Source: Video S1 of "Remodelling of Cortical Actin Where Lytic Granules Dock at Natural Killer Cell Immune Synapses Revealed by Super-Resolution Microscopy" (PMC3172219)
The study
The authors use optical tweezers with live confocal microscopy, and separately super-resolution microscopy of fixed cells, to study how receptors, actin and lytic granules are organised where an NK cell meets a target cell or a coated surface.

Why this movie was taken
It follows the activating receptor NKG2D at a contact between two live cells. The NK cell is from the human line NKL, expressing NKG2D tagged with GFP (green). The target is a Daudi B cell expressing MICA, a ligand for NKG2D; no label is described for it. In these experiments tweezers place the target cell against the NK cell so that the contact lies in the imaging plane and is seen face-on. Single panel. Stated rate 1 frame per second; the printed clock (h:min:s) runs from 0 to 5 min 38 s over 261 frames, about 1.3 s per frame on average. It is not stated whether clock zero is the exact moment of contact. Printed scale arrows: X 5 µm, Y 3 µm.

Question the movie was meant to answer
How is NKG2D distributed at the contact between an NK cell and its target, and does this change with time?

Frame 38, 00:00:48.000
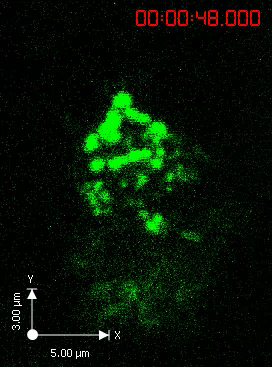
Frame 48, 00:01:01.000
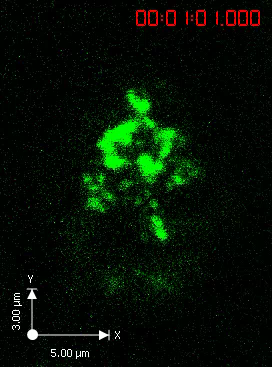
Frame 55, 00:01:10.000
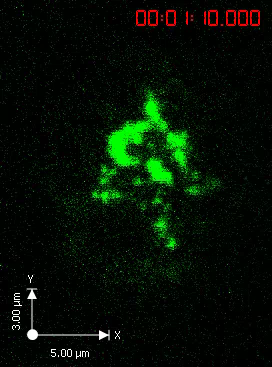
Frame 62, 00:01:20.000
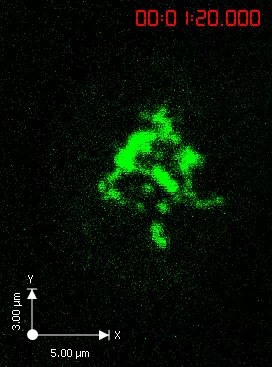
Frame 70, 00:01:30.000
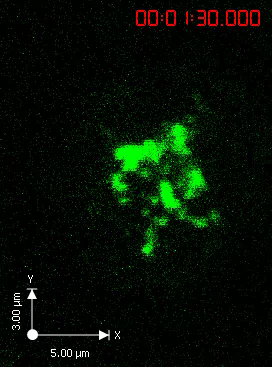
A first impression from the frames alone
The ring's weak seam may trace back to the bar rupture minutes earlier. Frames: a straight NKG2D bar spans the contact at 48 s and is two separated pieces by 57 s, one with the bright flank and one that becomes the base cluster. The later ring bridges this same side only by a thin thread (about 139-154 s). A seam appears there intermittently from 190 s, widens to about 0.5 µm by 269 s, closes from about 303 s and reopens from 328 s, although the joint has turned with the array. Inference: a material defect in cortex or membrane may keep a memory of the rupture and prevent stable rejoining. Caveat: a loose patch from the dim half joined the bright-flank corner at about 90-115 s, so the flank side of the joint may not be the original bar end.

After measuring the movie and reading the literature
Receptor ring's recurrent gap: not the old break
In one natural killer cell (1 of 1 in which this could be followed) a bar of NKG2D receptors pulls apart about a minute in and the later receptor ring repeatedly gaps beside one of the pieces, but the clump on the other side of that gap was never part of the bar, so the gap is not the old break reopening.

Limits first: this is one cell and one rupture. Whether ring gaps generally fall at old breaks cannot be tested here, and no actin, membrane or target label exists to test a cause.

When this NK cell meets its target, NKG2D clusters draw inward into a ring. The first reader saw a bar of receptor break and proposed that the ring's later weak spot remembers the break. The break is real. The proposed memory is not supported.

The bar is continuous at frames 38-41 and parts over frames 42-47 (53-60 s), its neck falling from about 230 to 55 grey levels, with no matching image jump. It was brief: its left end had been a separate dot seconds earlier.

The left piece retracted into the bright flank. The right piece became the base cluster, B. A third body, a dim patch 3.8 um from B at frame 52, docked under the flank and became the lower-left corner. Traced backwards, the left lip of the gap came from this patch in 36 of 36 runs (nine start frames, four settings), while B came from B in 36 of 36. These runs share the same images and are not independent. For the last opening the right lip traces mostly to a neighbour of B at frame 150.

The gap itself is genuine and not random. The ring's deepest point lies at this joint in 91% of frames 96-148 and 83% of frames 208-231, against 16% by chance. That speaks against calling it just any junction, and the first reader deserves credit. But in between the joint seals, the neck reaching 0.75-1.05 of ring brightness at 205-246 s except for one dip to 0.61, and later the opposite side is deeper (58% of frames 232-255). Other sites gap in about half of frames. A 47% brightness step flatters the sealing, and the reopening follows the largest displacement in the movie. Video S3, another conjugate, shows several recurrent gaps but no bar to follow.

My reading: a junction of B and a late-arriving patch (about 90%), reopening because clusters merged incompletely (about 70%, inferred). A one-sided weakness of B is not excluded.

The paper prints this cell, flipped, as Fig. 1B: bar at 30 s, notch at 150 s, ring at 240 s. The passages read call the ring stable, without substructure. Inward movement and merging of clusters is known, for example in B cells. What remains is a small detail in one cell.

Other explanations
1. Material memory of the rupture between the two torn ends: about 3%. For: B borders the seam, which turns with the array and is deepest above chance. Against: the other lip came from D in 36 of 36 backtracking runs; the seam closes for 40-50 s; the bar was itself only seconds old.
2. One-sided weakness of fragment B (it joins poorly with any neighbour): about 7%. For: above-chance position; B also has a weak joint on its other side before 192 s (0.36-0.53 at 292-324 degrees). Against: B fuses with E and with nearby pieces; it joins D fully at 205-246 s. Being the brightest cluster also makes its borders look deep.
3. Focus, tilt, stage movement or gain as the main cause of closing and reopening: about 12%, and a likely contributor. For: 47% brightness step at frames 165-166; big displacement just before reopening. Against: the neck had already reached 1.02 at frame 162; the gap is local with sharp neighbours.
4. Fixed surface cause (fold, uneven contact, patchy ligand on the target): about 8%. For: more than 2 min at one joint. Against: the joint turns roughly 90 degrees with the clusters. No label to test it.
5. Vesicle passage at low-NKG2D spots: low; untested here, though Fig. 2C shows it in another cell.

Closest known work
Nearest: PMC3172219 (opened): same cell; clusters move inward into a ring. Same process; the bar break and the recurrent gap are visible in its Fig. 1B but not described in the passages read.
PMC6591008 (opened, keyword passages): B-cell receptor microclusters move inward and merge, needing Arp2/3. Same kind of process; differs in cell, receptor and central cluster; no reopening at a former break in the passages read.
PMC7049817 (opened, keyword passages): T-cell synapse held by cytoskeletal tension, F-actin/integrin ring fluctuates and the contact finally breaks symmetry. Differs: actin, whole contact, many minutes.
PMC3463929 (opened, keyword passages): review; centripetal NKG2D clusters forming a ring; no seam or splitting in the passages read.
PMC12936205 (opened; the word search returned only a methods passage; abstract): outward microclusters guided by actin waves; not a match.
What is left as new: only that, in one cell, one cluster junction of the NKG2D ring opens repeatedly, a detail of known cluster merging.

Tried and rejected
No duplicate or spliced frames. Rupture from a whole-image jump rejected. First circle-fit kymograph mis-centred at frames 191-195, replaced by a hole-centred one, itself mis-centred upward around frames 149-172, where its seam values (0.29-0.34) conflict with the neck measure (up to 1.02); the frames show contact there, so the neck measure is preferred and chance tests use frames 96-148 and 173-261. My earlier weighing of the late-phase 48% as near ordinary was wrong: chance is 16%. A check cross-correlation failed on a keyword, redone in a check. Forward flow smears late; backtracking added. Landmarks B and D were hand-picked from detected peaks, and the seam's expected angle was read off the same kymograph, which favours the seam. Not run, impossible here: random-position test over many cells, photoconversion, actin imaging. Videos S4-S5 (granule reconstructions) not opened.

